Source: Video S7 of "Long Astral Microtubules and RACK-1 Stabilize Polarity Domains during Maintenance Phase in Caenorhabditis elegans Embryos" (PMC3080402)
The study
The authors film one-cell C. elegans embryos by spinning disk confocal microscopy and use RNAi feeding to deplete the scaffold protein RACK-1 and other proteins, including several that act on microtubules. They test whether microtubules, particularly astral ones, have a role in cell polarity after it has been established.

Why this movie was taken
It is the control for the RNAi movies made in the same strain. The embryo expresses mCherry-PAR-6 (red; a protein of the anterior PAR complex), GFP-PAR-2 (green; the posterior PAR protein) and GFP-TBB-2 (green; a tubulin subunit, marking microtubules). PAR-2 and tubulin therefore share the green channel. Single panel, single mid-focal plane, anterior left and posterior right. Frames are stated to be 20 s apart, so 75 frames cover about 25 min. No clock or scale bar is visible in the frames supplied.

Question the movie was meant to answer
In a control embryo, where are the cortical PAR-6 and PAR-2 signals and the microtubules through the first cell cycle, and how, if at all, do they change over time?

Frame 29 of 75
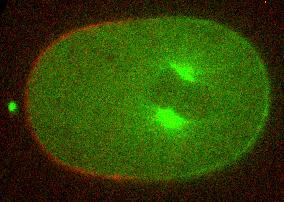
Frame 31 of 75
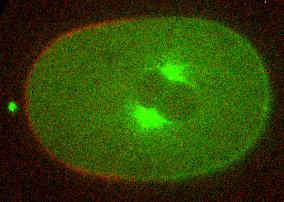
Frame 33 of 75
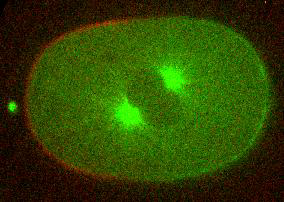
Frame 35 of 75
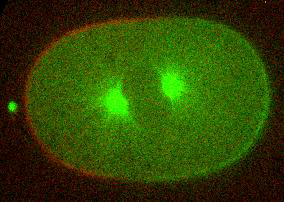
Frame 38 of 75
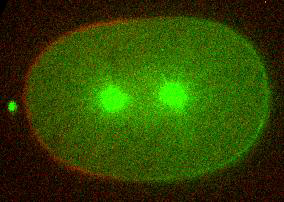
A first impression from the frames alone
The PAR boundary leans in the same sense as the rotating nucleus–centrosome complex. Seen: as the complex turns, PAR-6 comes to reach nearly half of embryo length on the trailing centrosome's flank but only about 40% on the other, where PAR-2 moves forward; the lean stops growing when rotation ends. Around frame 20 the small edge difference ran the other way, so the tilt reverses. Inference: if cortical dynein turned the complex against a loose cortex, the reaction torque should push the cortex the opposite way. A same-sense lean instead suggests coupling through cytoplasm, forces generated inside the cytoplasm, a local aster effect on PAR loading, or the embryo rolling a slanted boundary through the plane. This bears directly on whether astral microtubules affect an established boundary.

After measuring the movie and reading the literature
Polarity boundary tilt reverses, rotation link unproven
In one control worm embryo the line between the front and back polarity proteins swung by about 10 degrees around the time the nuclei and centrosomes turned, but it went on leaning afterwards and only 1 of 4 other turning embryos, all gene-depleted, leaned the matching way, so a link to the turn is not shown.

What cannot be tested comes first. There is one control embryo, in one plane, with no cortical marker and no control with rotation blocked. The cause of any lean is therefore untested here.

After pseudocleavage, the worm zygote's pronuclei and centrosomes move to the centre and turn onto the long axis. The first reader saw the PAR-6/PAR-2 boundary lean in the direction of this turn and inferred coupling through the cytoplasm or an aster effect.

The lean itself is seen. The centrosome axis turns from about 90 degrees at frame 28 to 170 at frame 36. PAR-6 reaches further back on the bottom flank beforehand (-15 px, frames 20-28) and on the top flank afterwards (+17.5 px, 34-36), a swing of about 11 degrees. The sign reverses in 6 of 6 measurement variants. PAR-2 agrees in sign but shares its channel with tubulin.

The timing is weaker. The top edge is already moving posteriorly before the turn. Only 3 of 6 variants speed up during it, and the lean is larger in frames 39-43 than when rotation ends, although bottom-edge fits are poor by then.

The direction does not repeat: 1 of 4 rotating embryos matches, all of them RNAi-treated. In rack-1 the boundary leans most while the axis is still transverse, then swings against the turn. In zen-4, which turns the opposite way, the measurable PAR-6 edge stays put during the turn and moves later. In rab-11 a large lean stays. In dnc-2 the PAR-6 lean matches, but during anaphase and furrowing, and a weak green fit has the other sign. RNAi may disturb a coupling, so this count weakens the idea without excluding it.

Rolling is a serious rival. At frames 51-54 the lean is lost and a polar-body-like structure enters the plane, as a slanted boundary rolling through the section would give; rotational cortical flow around anaphase is known (PMC6803361). During the earlier turn both centrosomes stay in plane, though the cortex could slip separately.

The nearest opened paper is the source. It plots unsigned boundary angle at nuclear envelope breakdown (control mean 4.6 degrees, over half between 5 and 15) and calls the boundary stable. What is left as new is a sign reversal in one embryo.

I conclude that this control boundary shifts by several degrees, within the range already plotted. Slow drift is the likeliest cause and rolling next; neither is shown. The torque argument is not supported.

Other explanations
Rolling of a slanted boundary through the plane (about 30%). For: at frames 51-54 the positive lean is lost and a polar-body-like green structure enters the plane at lower anterior; rotational cortical flow near anaphase is known, especially in compressed embryos (PMC6803361), and these sit under an agarose pad. Against, frames 28-38: both centrosomes stay in plane with smooth separation, and the known flow is later. A cortex-only roll was not tested.
Same-sense coupling or local aster effect on PAR loading (about 15%). For: the sign in the control and the rotation-window acceleration in 3 of 6 variants; dnc-2 PAR-6 lean goes from about 0 to +40 to +58 px (frames 56-64) with the bottom centrosome leading (by eye). Against: 3 of 4 rotating embryos do not match; the dnc-2 change coincides with anaphase, furrowing and movement along the top cortex, and its green fit is negative (-40 to -104 px, one +35); the control lean grows after the turn. RNAi could itself break a coupling, so these are not decisive.
Measurement effect (about 10%): bleaching, broad PAR-6 edge, green bleed. For: estimators disagree on bottom-edge travel. Against: 6 of 6 reverse sign and both flanks have similar amplitude at frames 32-36.

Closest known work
Nearest, opened: PMC3080402 (source). Same: PAR boundary angle in this strain, non-zero in controls. Differs: one unsigned value at NEBD. What is left as new is only that one control embryo's lean changes sign around rotation. 
PMC6803361 (opened, passages): rotational cortical flow in one-cell embryos near cytokinesis; supports rolling in anaphase; no PAR boundary lean found in the passages read. PMC6985163 (opened, passages): model of how PAR interface length and cell geometry set the axis; no centrosome rotation in the passages read. Abstract openings only: PMC4269833 (chiral counter-rotating cortical flow), PMC11194556 (cytokinetic ring rotates whole cell), PMC5552355 (dynein pulling in centration). Seven searches found no paper comparing lean sign with centrosome rotation; the search covers only open papers' titles and abstracts.

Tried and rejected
Half-threshold outline: clipped the anterior cortex, replaced by a red+green outline. Green PAR-2 edge: dominated by tubulin and cytoplasm, used for sign only; it conflicts with red in dnc-2 and is erratic in rack-1. Free-width sigmoid: bottom fit degenerate after frame 38, replaced by fixed widths. zen-4: top PAR-6 amplitude near zero; bottom PAR-6 edge is flat during the turn (161 px at frame 70, 162 at 82) and retreats to 130 by frame 90, after most of the turn; the green fit drifts from -6 to +16 px, opposite to prediction, but is weak. My first draft counted zen-4 as opposite; it is now counted as no match. Centrosome angles for dnc-2 and rab-11 were lost to truncated output, so their rotation is by eye. Outline rotation: rejected, under 1 deg. Large global roll in frames 28-34: disfavoured, not excluded.

